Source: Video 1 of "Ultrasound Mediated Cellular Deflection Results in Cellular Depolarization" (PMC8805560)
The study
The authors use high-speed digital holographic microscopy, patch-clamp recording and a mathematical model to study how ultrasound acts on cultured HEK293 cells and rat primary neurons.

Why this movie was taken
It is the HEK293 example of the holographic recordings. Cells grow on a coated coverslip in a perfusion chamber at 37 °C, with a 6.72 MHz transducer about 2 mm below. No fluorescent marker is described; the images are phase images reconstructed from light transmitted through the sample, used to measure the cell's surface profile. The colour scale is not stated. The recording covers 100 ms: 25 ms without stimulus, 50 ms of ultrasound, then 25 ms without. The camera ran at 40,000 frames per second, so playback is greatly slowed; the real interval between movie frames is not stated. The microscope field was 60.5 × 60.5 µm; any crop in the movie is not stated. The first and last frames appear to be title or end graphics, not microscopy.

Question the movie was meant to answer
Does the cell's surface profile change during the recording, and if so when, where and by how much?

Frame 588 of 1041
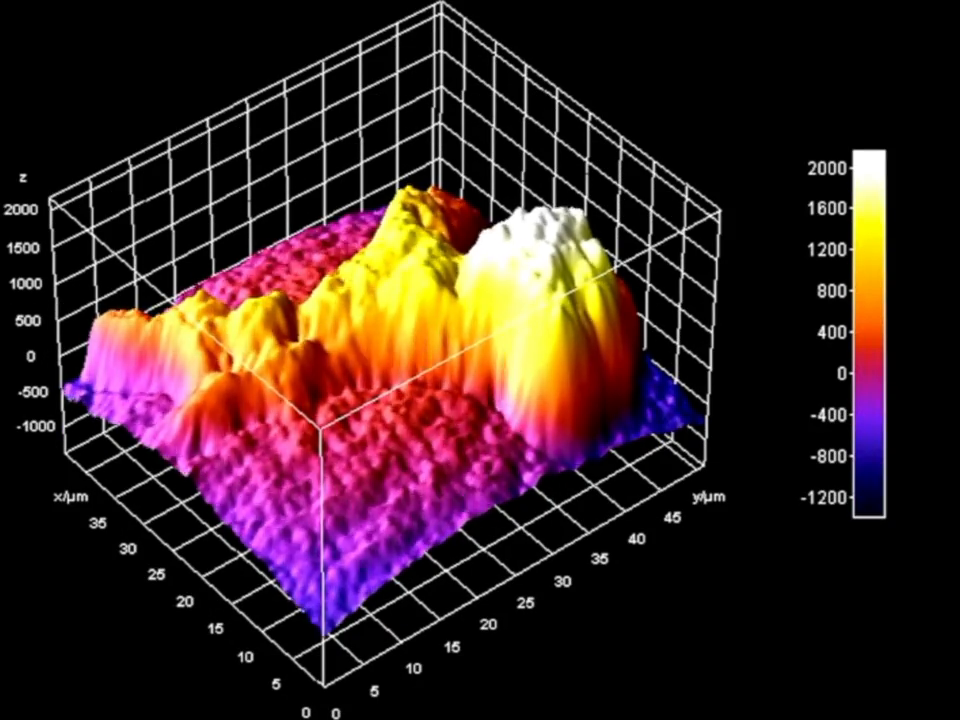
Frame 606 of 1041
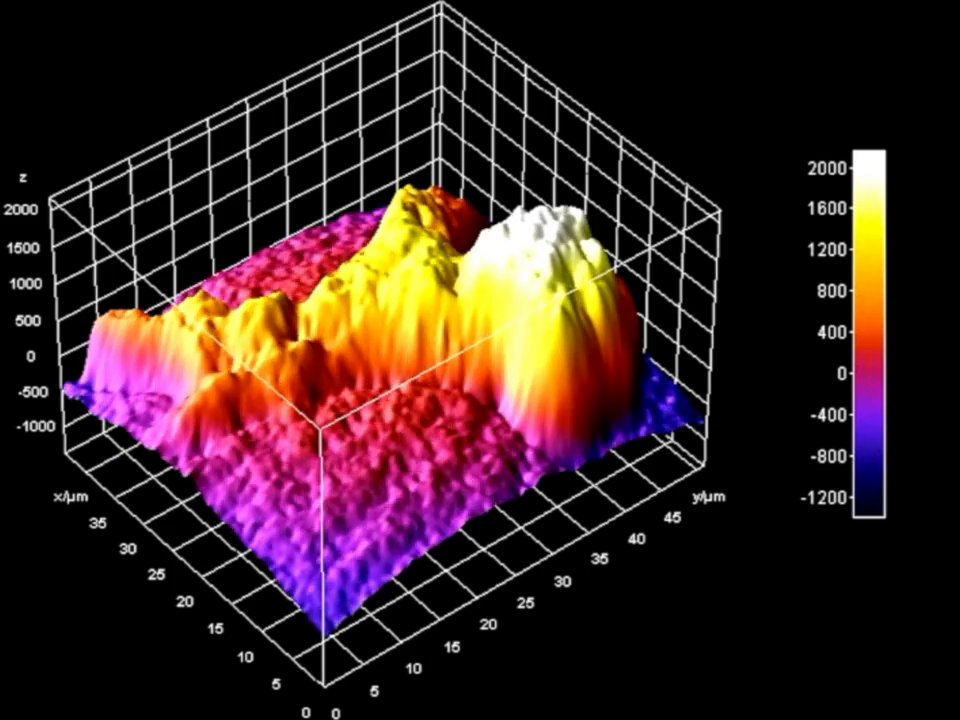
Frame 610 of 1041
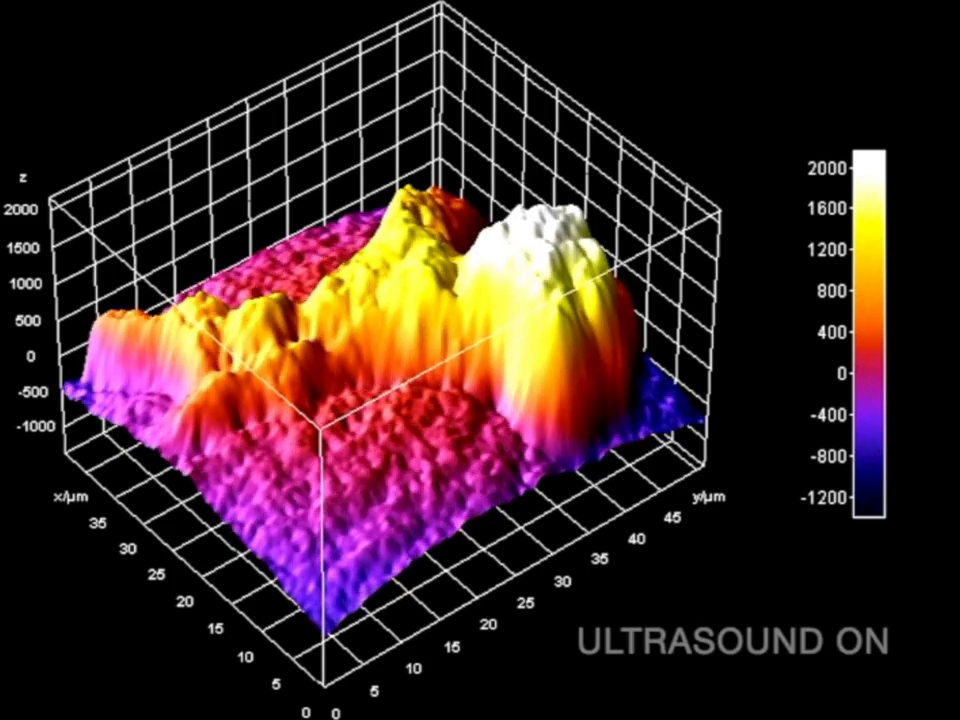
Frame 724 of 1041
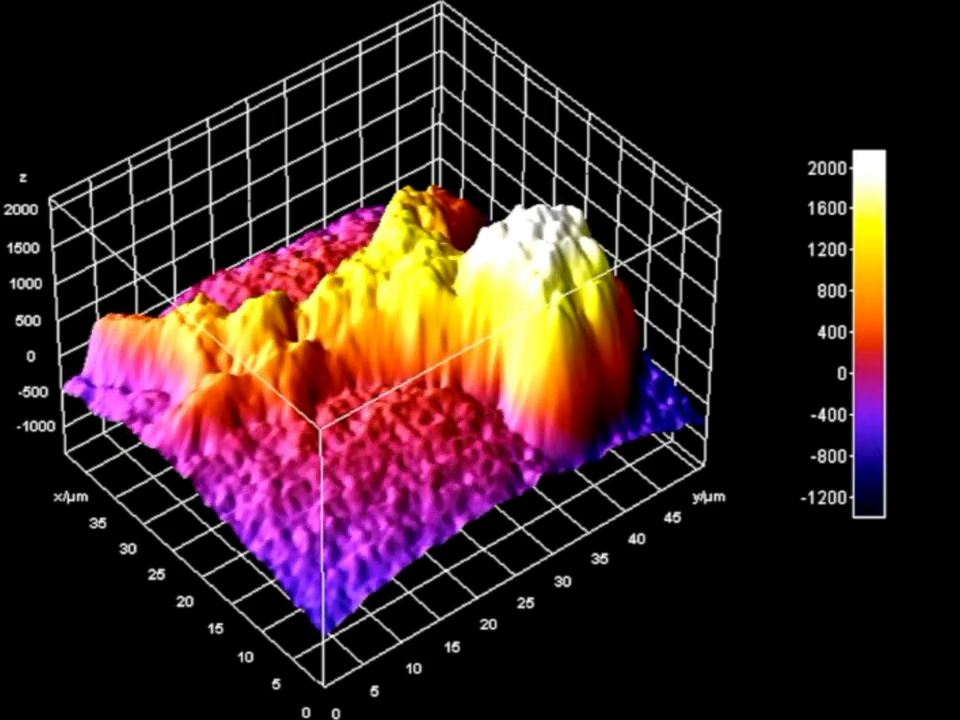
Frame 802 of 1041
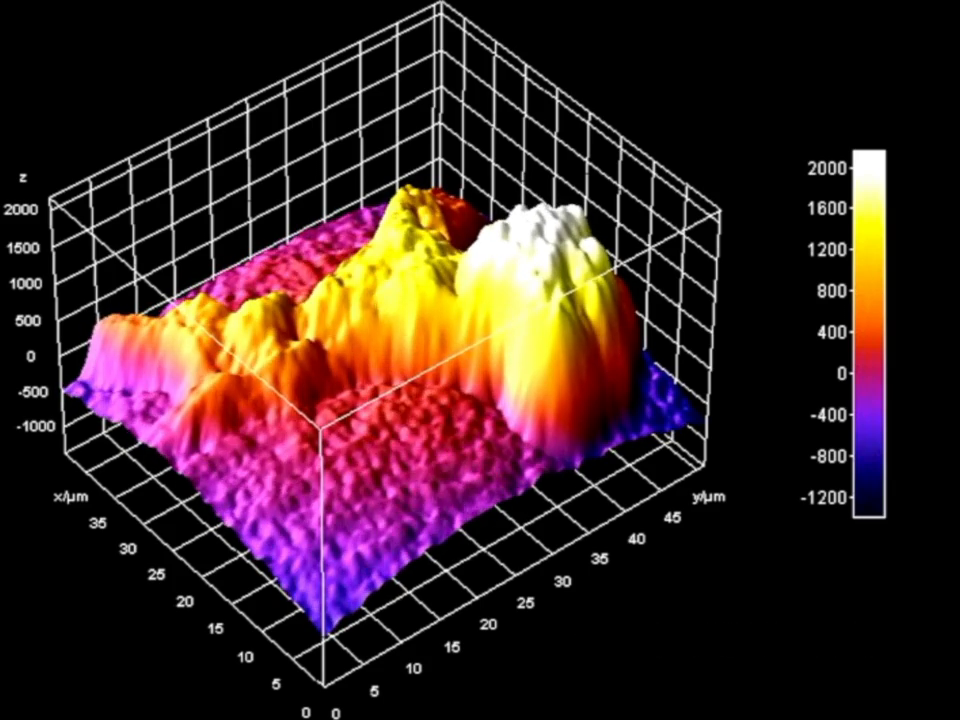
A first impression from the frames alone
Dome rises while the knobbly end sinks and the ridge summit between them hardly moves: see-saw pattern. Seen: the dome gains about 50-80 units, the knobbly end loses about 70-80, and the ridge summit, lying between them in this view, is nearly level. One reading is cytoplasm or cortex displaced at nearly constant volume. Another is a tilt or low-order warp of the phase background, with a node near the ridge. The tilt reading would explain opposite signs, unequal cell responses and moving ground together. The two differ after the label goes: the dome settles while the knobbly end keeps rocking, which argues against a single rigid tilt as the whole explanation.

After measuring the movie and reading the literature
Dome rises, arm sinks, but no shown see-saw
In one recording of one HEK293 cell group, a thick dome bobs upward four times around the ultrasound label while a thin arm sinks about 10 ms later, but nothing measured ties the two together, and bare glass behind the arm appears to sink just as far.

Does this group of HEK293 cells rock under ultrasound, one end up and the other down? The evidence is one dome, one ridge and one arm in one movie. The tests that would settle it, unrendered phase, a cell-free field, a sham and repeats, cannot be run from these files.

The time-averaged values largely hold. The dome gained 66 units on average around the label (peak +130), the arm end lost 39 (minimum -106, then about -63), and the ridge summit was near level at -10, against noise of 4. Texture tracking agrees, although the ridge shoulder rose and the dome's right wall also shifted sideways.

The linkage is not shown. The dome departs at frame 607 and peaks at 613, 639, 665 and 689. The arm departs at 645 and is lowest near 683, with later troughs at 717, 745 and 773. Correlation is -0.02 over the clip and +0.20 detrended, neither beyond phase-randomised controls. Within the label, raw r is -0.42, and to -0.70 if lagged; I do not trust this from two slow trends in one cell, but a delayed exchange of volume is not refuted.

A tilting background fails as a whole. The plane through the three cell points demands +245 to +283 units along the front; that edge moved under 10 at 683-691, although ground at the back left roughly follows the plane. Ground plane fits never predict the cell signals, yet recover an injected tilt.

Ground is not quiet, however. Behind the arm, bare substrate fell 89-133 units by silhouette and about 95 by colour, starting slightly before the arm. So the arm's fall cannot be taken as cell deformation. Its correlation with that ground is not significant, and ground in front of the arm rose slightly, so background is not proven to explain all of it. The dome's pulsing is strongest and in one phase on the dome, but nearby ground also has power at that period. I infer a dome-centred optical-thickness signal and a separate local disturbance near the arm; cause is untested.

The paper's Figure 1g, apparently from this group, plots a rise of about 115 nm across the arm with off-cell ends rising 85-110 nm. The passages read mention no opposite-sign change.

The label lasts about 22 ms on baseline timing, not 50, so 'after the label' may not mean 'after ultrasound'. The neuron movie, 0 of 1, cannot test a see-saw: soma colour rose above ground early and equalled it later.

Conclusion: separate changes seen, see-saw not supported; mainly a caution about uncorrected background.

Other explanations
1. Rigid tilt with a node at the ridge, about 3%. Against: at 683-691 the plane through the three cell points predicts +283 at the front corner, +245 along the front edge and -208 at the back (x 360-395); observed -5, -9, +11. For: at the back left it is roughly right (predicted -171 and -182, observed -126 and -67; at 707-715 predicted -80, observed -86). Ground plane R2 was 0.06 at 683-691 and 0.04-0.40 across six windows, never predicting the cell signals; an injected tilt was recovered (+80, -36, -96; R2 0.92).

2. Quadratic warp, about 7%. R2 0.16-0.63; at 683-691 predicts +17, +29, -27 against +92, -23, -98. An earlier fit, spoiled by failed colour patches, predicted -61 at the arm. Only 14 of 153 patches lie behind the cells, so a local warp there is poorly constrained.

3. Cytoplasm or cortex displaced at constant volume, about 8%. For: lagged r to -0.70 in the label window. Against: 38-frame onset gap, detrended zero-lag r positive, dome recovers while arm stays down. Volume balance could not be computed because flanks are hidden, so this is not refuted.

4. Whole-image drift, about 2%: ridge top and front ground stay within 1 px.

5. Both signals optical (fringe, focus, streaming, medium), about 20%: supported by moving bare ground; opposed, not excluded, by the dome's one-phase pulsing.

6. Something else, including lateral dome motion, about 10%.

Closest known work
Nearest opened: PMC8805560 (source): ultrasound-linked height change in HEK293 cells and neurons, plotted as maximum rise. Left as new: the opposite-sign, differently timed changes and moving bare ground in its Video 1, in one recording.
PMC3806737 (opened in passages): radiation force displaces and rings synthetic bilayers over milliseconds (model 0.17-0.28 um). Same ringing idea; no cells and no spatial map.
PMC11040383 (opened in passages): adherent cells move unequally in ultrasound, softer at the centre; in-plane motion at the ultrasound frequency.
PMC8035573 (opened in passages): aberrations superimposed on sample phase, background regions used to judge compensation; same artefact class, no ultrasound.
PMC7856903 (abstract in search only): acoustic streaming deforms cells; gigahertz device.

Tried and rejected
First ground fit included colour failures down to -581 units; refitted with medians and patches beyond 200 units dropped, which could also drop genuine large changes. Lower silhouette at the far-left corner (x 70-110) read 3-8 px upward but depends on a dark-blue threshold and was not relied on; if real, ground beside the sinking arm rises. Lagged correlations to -0.70 were not relied on: one cell, four pulses, 15 lags tried, two slow trends, and no null was run for lags. The significance test covered zero lag only. Two scripts failed part-way and were rerun. Millisecond values assume 96 frames equal 25 ms; the neuron movie has 100 frames before change and about 200 labelled, consistent with 25 and 50 ms. Whether ultrasound in this movie truly ended at 693 is unresolved.

